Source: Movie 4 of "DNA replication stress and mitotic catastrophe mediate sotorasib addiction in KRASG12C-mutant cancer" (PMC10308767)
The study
Sotorasib is a drug that blocks the mutant protein KRAS G12C. The authors grew human cancer cell lines carrying this mutation in rising doses of sotorasib until they grew in 5 µM drug, then compared these resistant cells with the drug kept in the medium or taken out.

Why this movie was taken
It is part of live imaging of resistant cells with and without the drug, used to follow individual cells and their divisions. The cells are H23-SR, the resistant subline of the human non-small-cell lung cancer line NCI-H23, cultured without sotorasib for 13 days. A companion movie shows H23-SR cells kept in 5 µM sotorasib. Single panel, transmitted light in grey (it looks like phase contrast; the paper does not name the mode for the movies), with no fluorescent marker. One frame every 10 min; the printed clock runs from 0 to 570 min. Scale bar 50 µm.

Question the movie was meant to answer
How do resistant cells behave over several hours after long culture without the drug, and if a cell divides, how long does division take and what becomes of the daughter cells?

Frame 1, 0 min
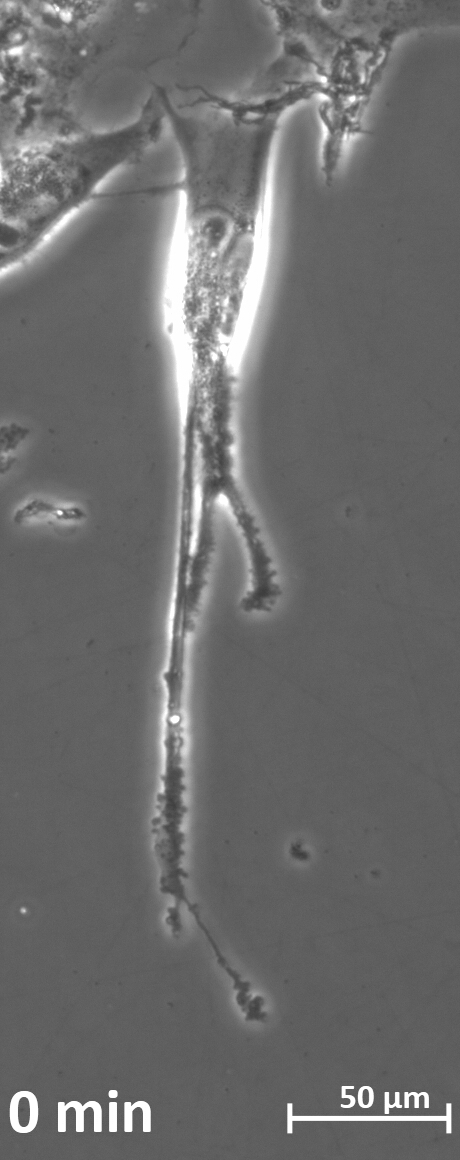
The system is a human lung cancer cell whose growth is driven by mutant KRAS. KRAS G12C stays GTP-bound too long and feeds the RAF-MEK-ERK pathway, which promotes proliferation and also influences adhesion, actin and cell shape. Sotorasib traps the protein in its GDP-bound form. H23-SR cells have adapted to grow despite this block, and in other inhibitor-resistant lines, removing the drug can let ERK signalling overshoot and become harmful. Thirteen days after withdrawal, the movie asks whether such a cell still moves, divides and leaves viable daughters.

The central cell is in interphase and attached: it is flat, with a probable nucleus and dark nucleolus beside granular cytoplasm, and shows no mitotic rounding. It spreads a thin, broad lamella toward its neighbours, while on the cell-free side it stretches into a tail of roughly 200 µm with a shorter side branch. The bright halo along the body suggests that it is thicker there, perhaps under tension between its two ends. The knobbly, dark-edged processes are probably ruffled or poorly retracted membrane, as expected if protrusion outpaces release of adhesions. That shape could reflect altered KRAS signalling, but one still frame cannot show this, nor which way the cell is moving.

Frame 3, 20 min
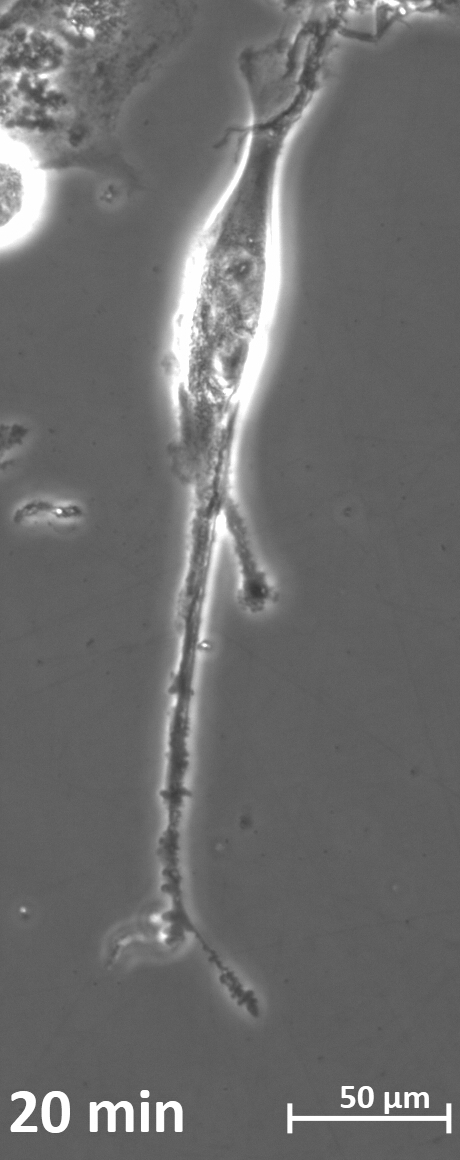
The cell is shifting its weight away from its neighbours and toward the long process. Its broad lamella narrows to a stalk that still holds the neighbours through dark, branched strands, and the nucleus moves about 10 µm toward the free side. Rear adhesions are probably letting go while actomyosin contraction squeezes the body into a spindle. The thin bridge to the adjacent cell breaks within the first 10 min, leaving a stub that is gone by 20 min. The long process itself does not advance: its forked tip stays where it was. The curved, bright object beside it at 20 min is blurred, ringed by diffraction and absent at 10 min, so it is more likely drifting debris than a ruffle. Whether this process is a tail or a leading edge is therefore still undecided.

The visible nucleolus argues that this cell is still in interphase. Its neighbour pulls back and becomes compact and bright, trailing a thin process; this could be mitotic rounding or simple detachment, and these frames cannot tell which.

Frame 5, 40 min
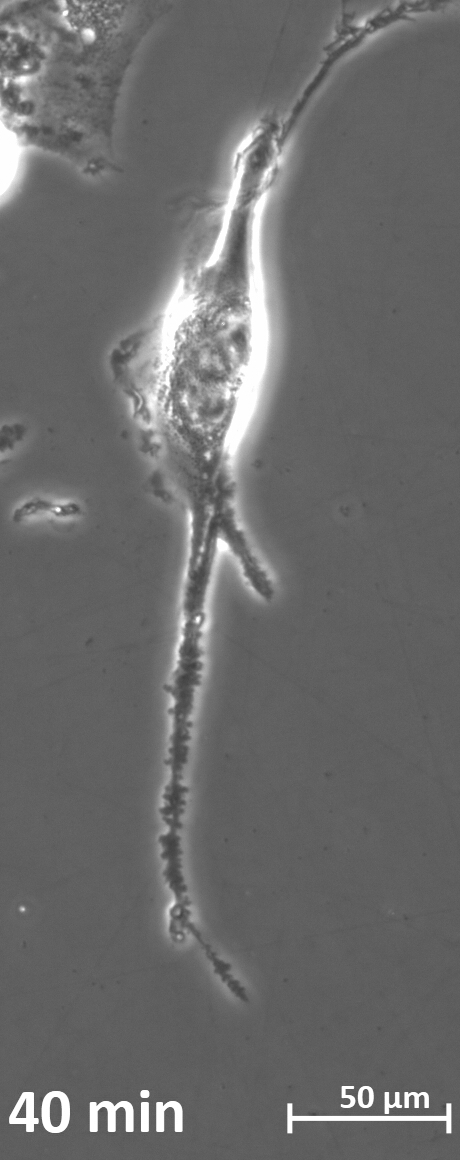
The cell keeps shortening its neighbour-side end and is opening a new protrusive front along its flank. The broad stalk collapses into a short, blunt process still tethered by one thin strand, probably a retraction fibre held by the last adhesions. The body shortens and widens as the nuclear region moves roughly another 15-20 µm toward the long process. By 30 min a thin fringe appears along one flank, and by 40 min it is a lamella about 15 µm wide with a thick, dark, folded margin, suggesting local Rac- and Arp2/3-driven actin assembly. The long process hardly advances and becomes knobbly nearer the body, perhaps from slack membrane, so polarity looks unsettled. The body is not rounding for mitosis.

As the body turns and thickens, its nuclear region appears as two rounded compartments, each with dark nucleolus-like bodies and separated by a granular line. The cell may be binucleate, or it may have one deeply lobed nucleus; phase contrast alone cannot decide. The difference matters, because binucleate cancer cells usually do enter mitosis, and tetraploid cells can then divide multipolarly (PMC3208627).

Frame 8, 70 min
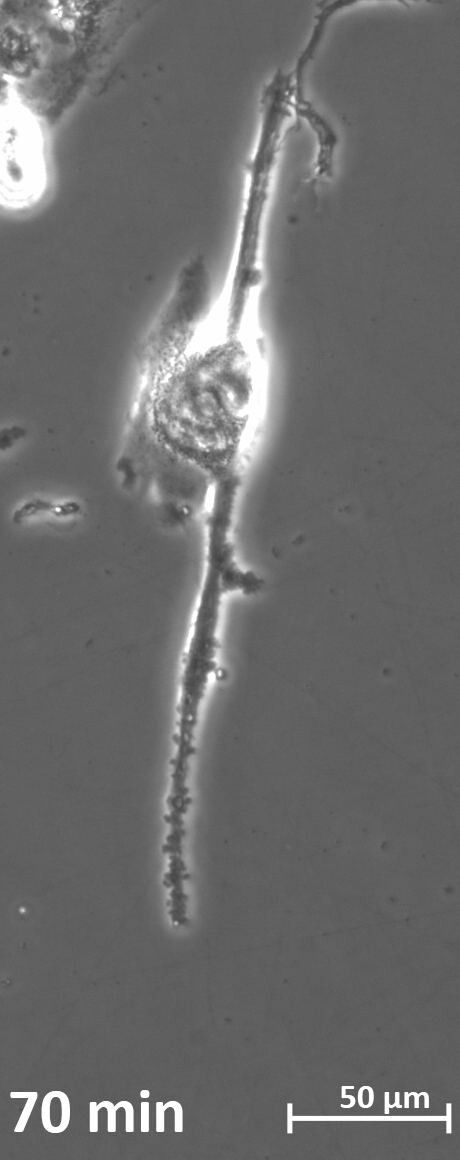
The cell is pulling in its side extensions and gathering cytoplasm around the nuclear region, leaving a compact body between two thin processes. The flank lamella spreads to about 20-25 µm by 50 min, then narrows and shifts along the body, so protrusion there was brief. The forked tip of the long process shortens slowly and is gone by 70 min, while the side branch shrinks to a stub, probably through loss of adhesion and actomyosin contraction.

The neighbour-side end briefly opens a small fan at 50-60 min. It then draws out into a longer, slimmer shaft, still joined to the distant strand, as the body contracts and its centre moves roughly 10 µm the other way. This end is therefore still held and under load.

The rounder, brighter-edged body could be early mitotic rounding, in which some cells keep thin processes, or just contraction between migration attempts. The two nuclear compartments, still separate at 50 min, can no longer be told apart by 70 min, and dark curved structures lie in their place. These could be nucleoli, overlapping nuclei or condensing chromatin; without a metaphase plate, mitosis is unproven.

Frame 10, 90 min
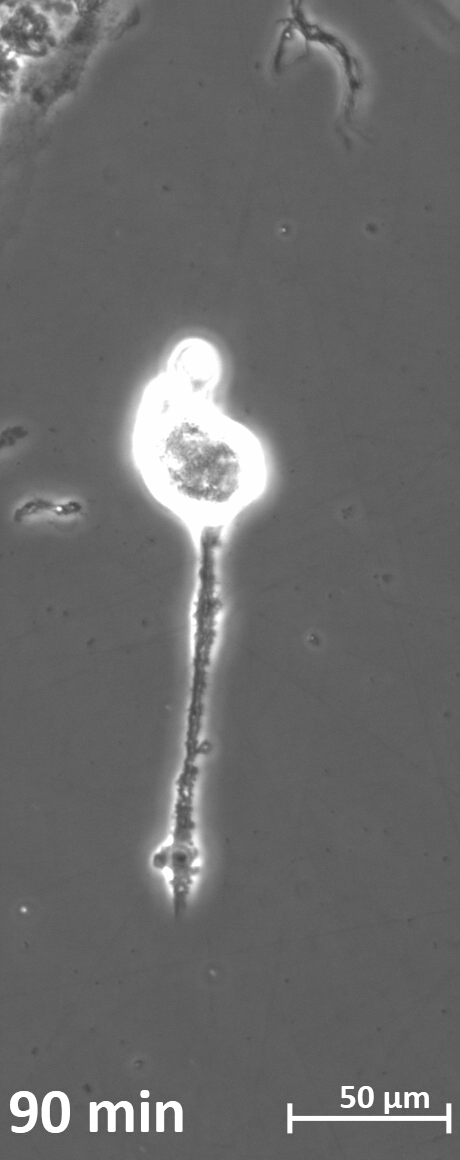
The cell loses its hold on the neighbour side and contracts abruptly into a thick, rounded body. At 80 min it is still stretched between both processes and keeps its flank lamella. Within the next 10 min the roughly 80 µm neighbour-side shaft and the lamella are both gone, leaving a smooth bulb of about 15 µm that is probably recoiled shaft or a bleb. The dark strand is left behind and springs back about 20 µm the other way, so the link was under tension.

The body shifts toward the still-anchored long process, whose tip barely moves but gains a lumpy swelling, perhaps recoiled membrane and cytoplasm. One broken tether would not explain losing the lamella too, so broader adhesion disassembly with RhoA-driven cortical contraction is likely. Mitotic entry does this in many cells and is now more plausible. Contraction without division, or early blebbing death, remains possible, since the halo hides the chromatin and no metaphase plate is visible.

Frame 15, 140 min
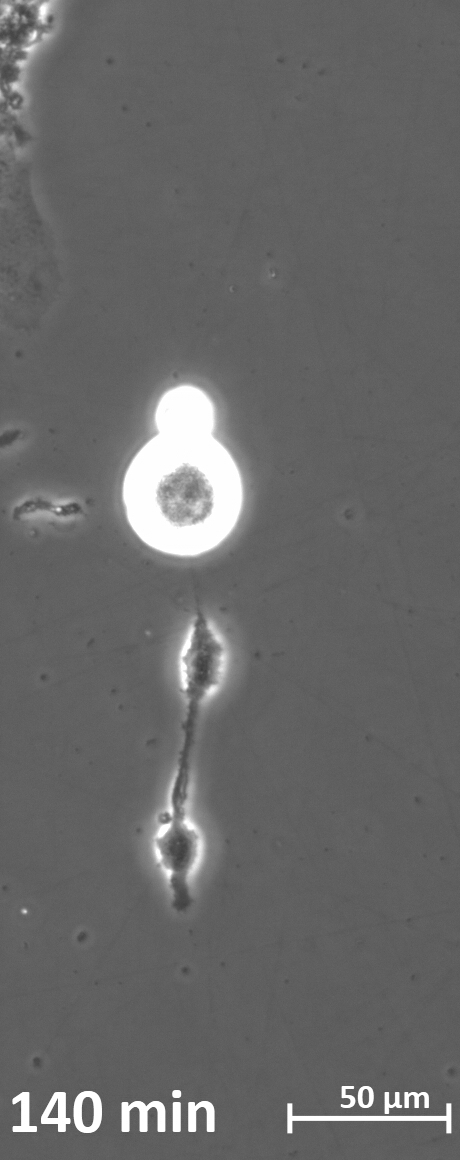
The cell is completing its rounding, most likely for mitosis. Within 10 min the long process collapses from a continuous shaft into two beads on a thin strand, joined to the body by little more than a thread. That thread becomes very faint by 130-140 min but does not disappear, so the process stays connected, if barely, and its far tip stays anchored. Its substrate-held beads suggest tension-driven pearling as the cytoskeleton weakens; by 140 min the bead nearer the body has lengthened, perhaps refilling or re-spreading. Mitotic cells normally remain tied to the substrate by thin retraction fibres, and oncogenic Ras makes these more prone to snap (PMC7614879).

The body then changes more slowly, from a lopsided oval to an almost perfect sphere. In mitotic cells, RhoA-driven cortical tension and osmotic swelling do this. The bulb changes shape but persists for 50 min, too long for an ordinary bleb, so it is probably recoiled shaft cytoplasm held behind a tense neck. The smooth outline without fragmentation weakens the death reading, but the halo still hides any metaphase plate. Meanwhile, a neighbour extends a thin lamella, so cells here can still spread.

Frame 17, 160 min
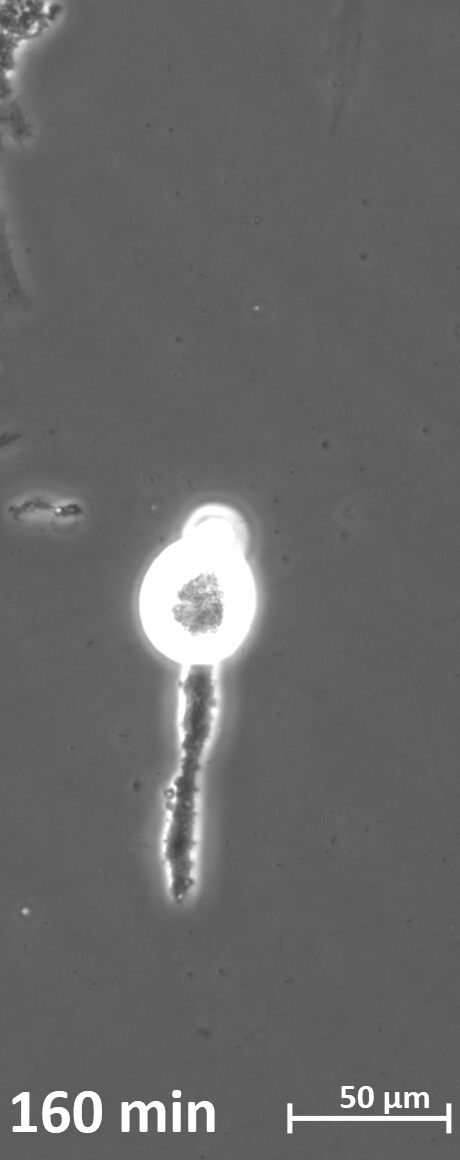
The rounded body is being hauled along its surviving process, so the process is still a working part of the cell. The faint thread thickens by 150 min, and by 160 min the two beads have evened out into a continuous, rough-edged shaft about 70 µm long that meets the body directly. The far tip stays put while the body moves roughly 7 µm toward it, then about 25 µm in the next 10 min. Firm adhesion at the tip and actomyosin shortening of the process would do this, with a loosely held sphere offering little drag. Slackening tension, or cytoplasm flowing back in, probably reversed the pearling.

The bulb sits lower against the body and gains a thinner outer cap, perhaps membrane lifted from the cortex, or the bulb tilting behind the body. The body remains single and phase-bright, with no furrow or readable metaphase plate; the notched grey centre may be halo. Mitosis remains possible but unproven. The neighbour, meanwhile, withdraws its lamella.

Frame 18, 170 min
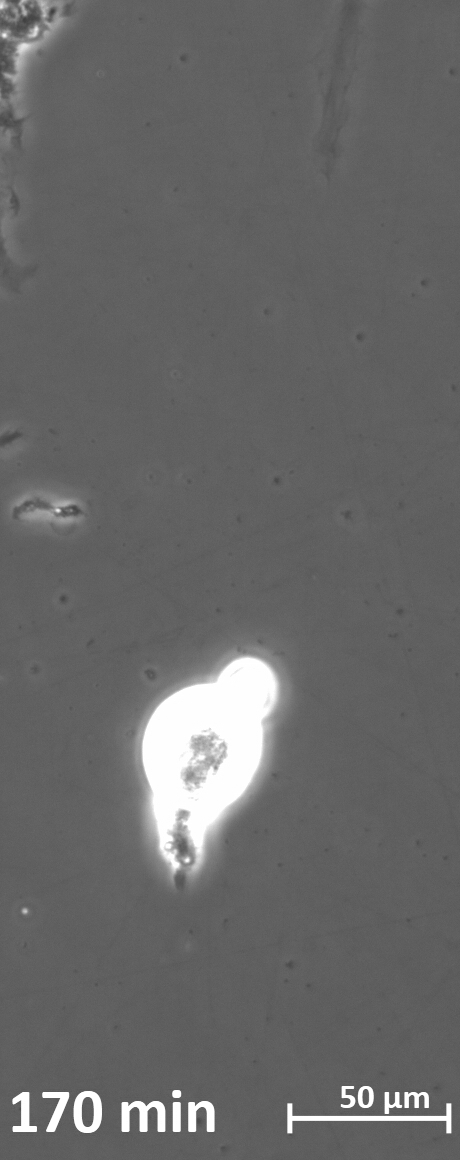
The cell now reels itself in along the anchored process, and faster than before. The tip stays within about 5 µm of its old place while the body travels roughly 45 µm toward it in 10 min, after about 7 and 25 µm in the previous two intervals. Carcinoma cells usually crawl well below this speed, so this is probably actomyosin and elastic shortening against firm tip adhesions, with the rounded body almost free of the substrate. The 70 µm shaft shrinks to a stub as its cytoplasm and membrane merge into the body, which turns from a sphere into a teardrop.

The bulb stands out again at about 18 µm and has swung to one side, perhaps because the body rolled, so it has kept its contents. Its neck is not evidence of a furrow, since the bulb dates from the recoil at 90 min. Mitosis remains unproven: the chromatin is still hidden.

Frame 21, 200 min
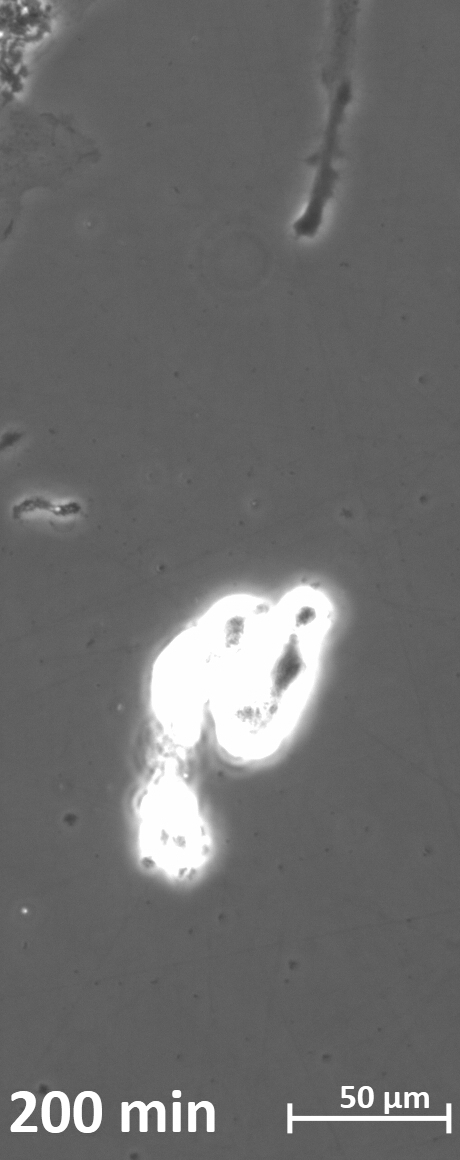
The cell breaks its single rounded outline and is probably attempting cytokinesis, about 110 min after the abrupt contraction. From 170 to 190 min it lengthens modestly and curves, while the bulb's neck broadens until bulb and body share one outline. Within the next 10 min the cell becomes three main lobes: two large ones side by side, separated by a deep cleft open on one side, and a third of about 23 by 34 µm at the former process tip, joined through a bubbly, ragged neck.

Elongation followed by sudden clefting fits anaphase and a RhoA-driven actomyosin furrow. The timing fits too: in the companion movie, two H23-SR cells on drug stay round for about 100 and 130 min before they furrow. Those cells split into two even lobes, however, whereas three unequal lobes here suggest a multipolar spindle or unstable cortex. The two nuclear compartments seen at 30-50 min would make a multipolar spindle more likely if the cell was binucleate. The halo hides chromosomes, so the third lobe may instead be anucleate swollen process cytoplasm, and violent blebbing before death could also produce this shape.

Nearby, one cell spreads a thin lamella again, and the dark strand on the neighbour side lengthens by roughly 18 µm and thickens, probably a neighbour's regrowing process.

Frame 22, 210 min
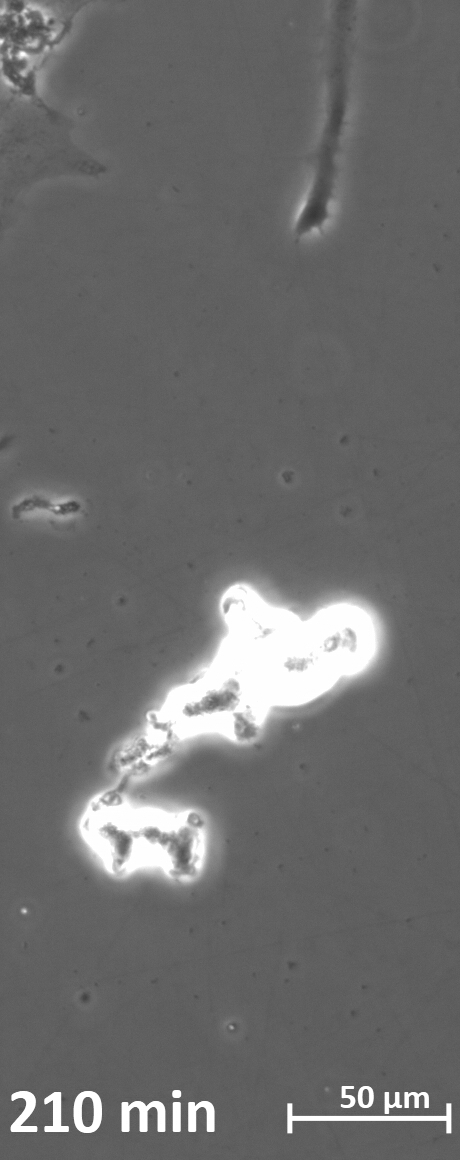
The cell is still violently reshaping its cortex and drawing apart into unequal pieces. The deep cleft I read as a probable cytokinetic furrow has not held: the two large lobes unfold into one elongated mass of about 75 µm, with a rounded lobe at the far end, a small knob and new shallow notches. A committed furrow normally narrows in place, so this looks more like RhoA-driven contraction pushing cytoplasm between weak cortical regions, as in the blebbing seen in late mitosis or before death.

The lobe at the former process tip is now the best candidate for a separate product. Its bubbly neck draws out into a ragged strand ending in a thin thread, while the lobe broadens to about 39 by 26 µm with angular corners, perhaps held by new adhesions. It could be a daughter or an anucleate fragment; its dark granular patches do not identify chromosomes.

The neighbour's process thickens while its tip holds position.

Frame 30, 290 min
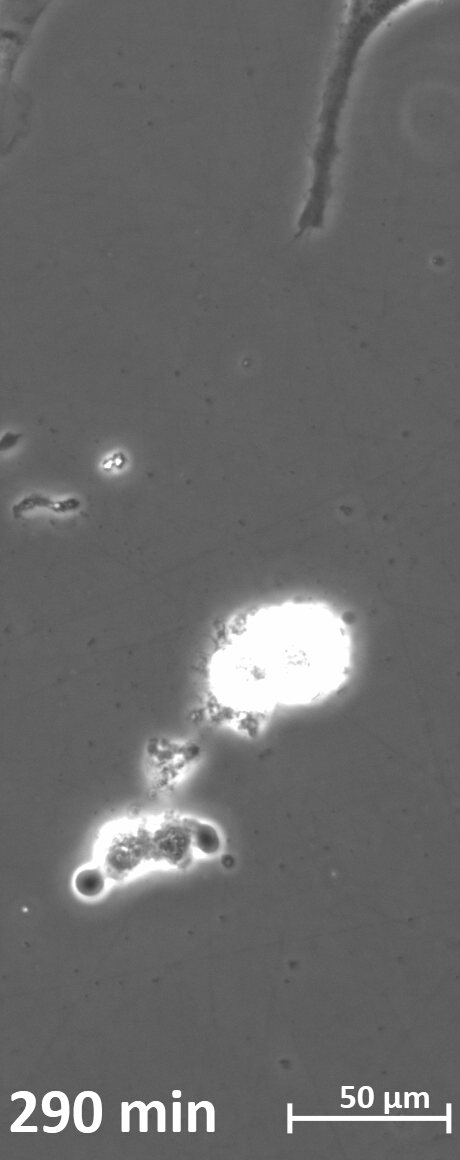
The cell is now most likely dying in pieces. The former process-tip lobe bends and rounds into a dumbbell with two dark granular patches, then loses much of its phase-bright halo from 250 min, so the patches stand out. By 280 min it puts out smooth, phase-dark blisters at both ends, and one grows from about 6 to 9 µm in 10 min. Actomyosin blebs usually retract within minutes, so this looks more like membrane detached from a failing cortex and swelling with water as ion control is lost. This lobe is now unlikely to be a viable daughter.

Its ragged neck balls up, parts from the lobe by about 250 min and from the main body by about 280 min, leaving an isolated granular cluster.

The main mass settles into two lobes, each with its own granular patch, by 220-240 min. The waist between them stays near 30 µm, never narrows as a working furrow would, and fills in by 290 min to leave one compact body of about 46 by 33 µm fringed with small bubbles. If the patches are chromatin, cytokinesis has failed between them. The body stays phase-bright, so its membrane may still be intact. Apoptotic fragmentation followed by secondary necrosis fits, as does death after failed mitosis; excess ERK signalling remains a guess.

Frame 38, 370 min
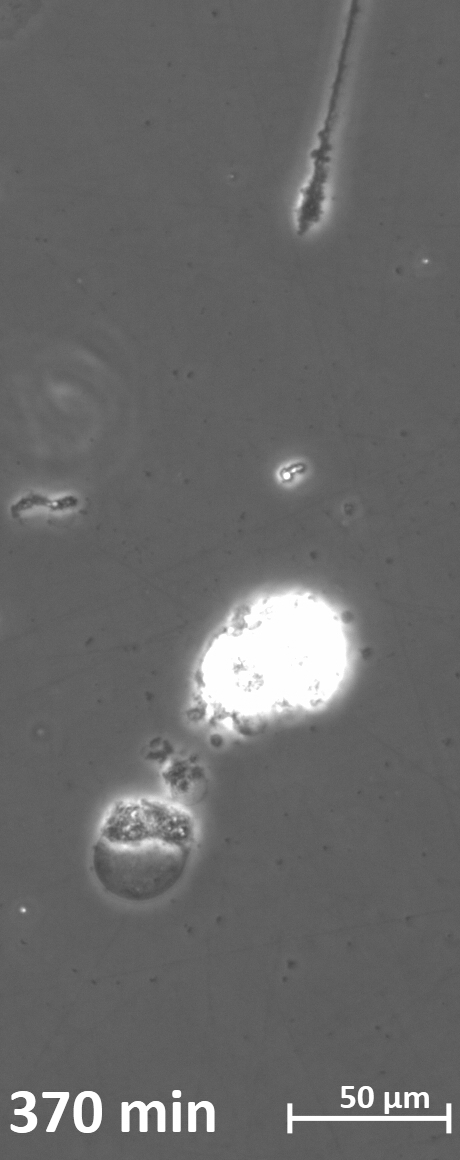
The detached process-tip lobe is now losing its membrane barrier, while the main body still holds. Its two end blisters widen by 320 min. By 330 min one has spread along the flank, and by 340 min a single dome covers that side, probably after the two merged. The halo collapses as the blister swells. By 360-370 min the dome, about 29 µm wide, has stopped growing and is nearly as pale as the medium, while granular remains stay packed in a cap. Water entry probably lifted the membrane off the collapsed cytoskeleton, then leakage drained soluble protein. This is necrotic swelling in form; without a caspase marker it could be primary or secondary to apoptosis. It effectively ends this lobe's candidacy as a viable daughter.

The isolated neck cluster dims by 320 min and bears a thin, empty-looking bubble. The pieces are failing at different times, so their membranes are probably separate. The main body stays strongly phase-bright, with only small marginal blisters, and its outline grows by roughly 10-20% from 300 to 370 min, perhaps by swelling or slumping, so its death remains unproven.

The neighbour's process thins to a narrow shaft with a lumpy, anchored tip, probably stretched or drained as its cell body moves away.

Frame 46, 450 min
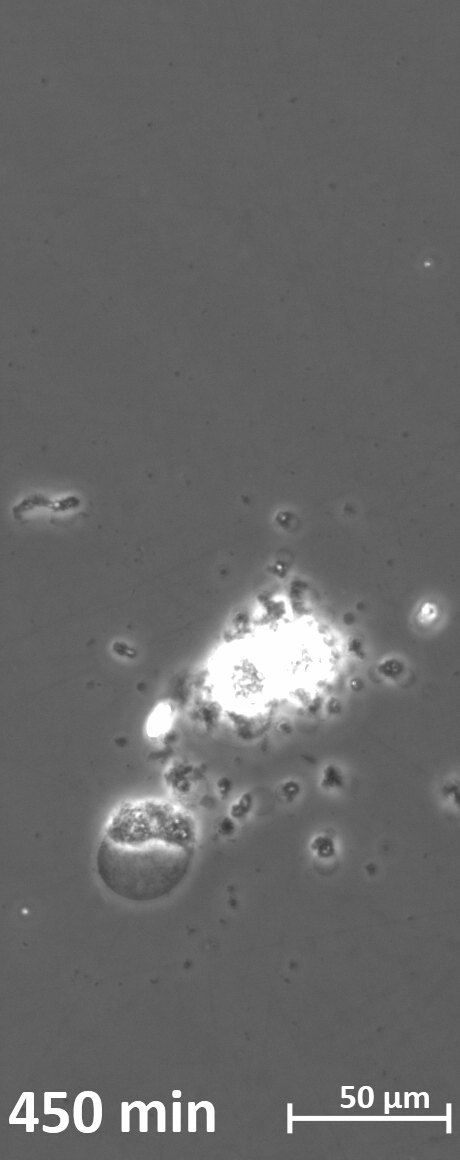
The main body is now breaking up too, most likely by apoptosis. Its margin roughens by 390-400 min, the first dark fragments lie beside it by 400-410 min, and from 420 min dark, granular fragments, mostly about 5-9 µm, surround it and scatter nearby. Its phase-bright core shrinks from roughly 50 by 41 to 42 by 31 µm, mostly between 410 and 430 min. In apoptotic cells, caspase-activated ROCK1 drives actomyosin blebbing and fragmentation; shedding from a failing cortex could look similar. The core stays phase-bright without a large clear blister, so it probably has not yet burst as the process-tip lobe did.

The two granular patches become clearer again in the core by 410 min. They could be separate chromatin masses after failed division, or thinner cytoplasm showing through the glare. Loose debris, including a bright 12 µm rod, drifts past, so not every particle here need have come from this cell.

The process-tip lobe barely changes, as expected of a spent remnant. The neighbour's process, still reaching nearly 70 µm into view at 380 min, is gone by 390 min, leaving only a faint line. Its tip probably lost its hold and the stretched shaft sprang back, much as the dying cell's own neighbour-side shaft did.

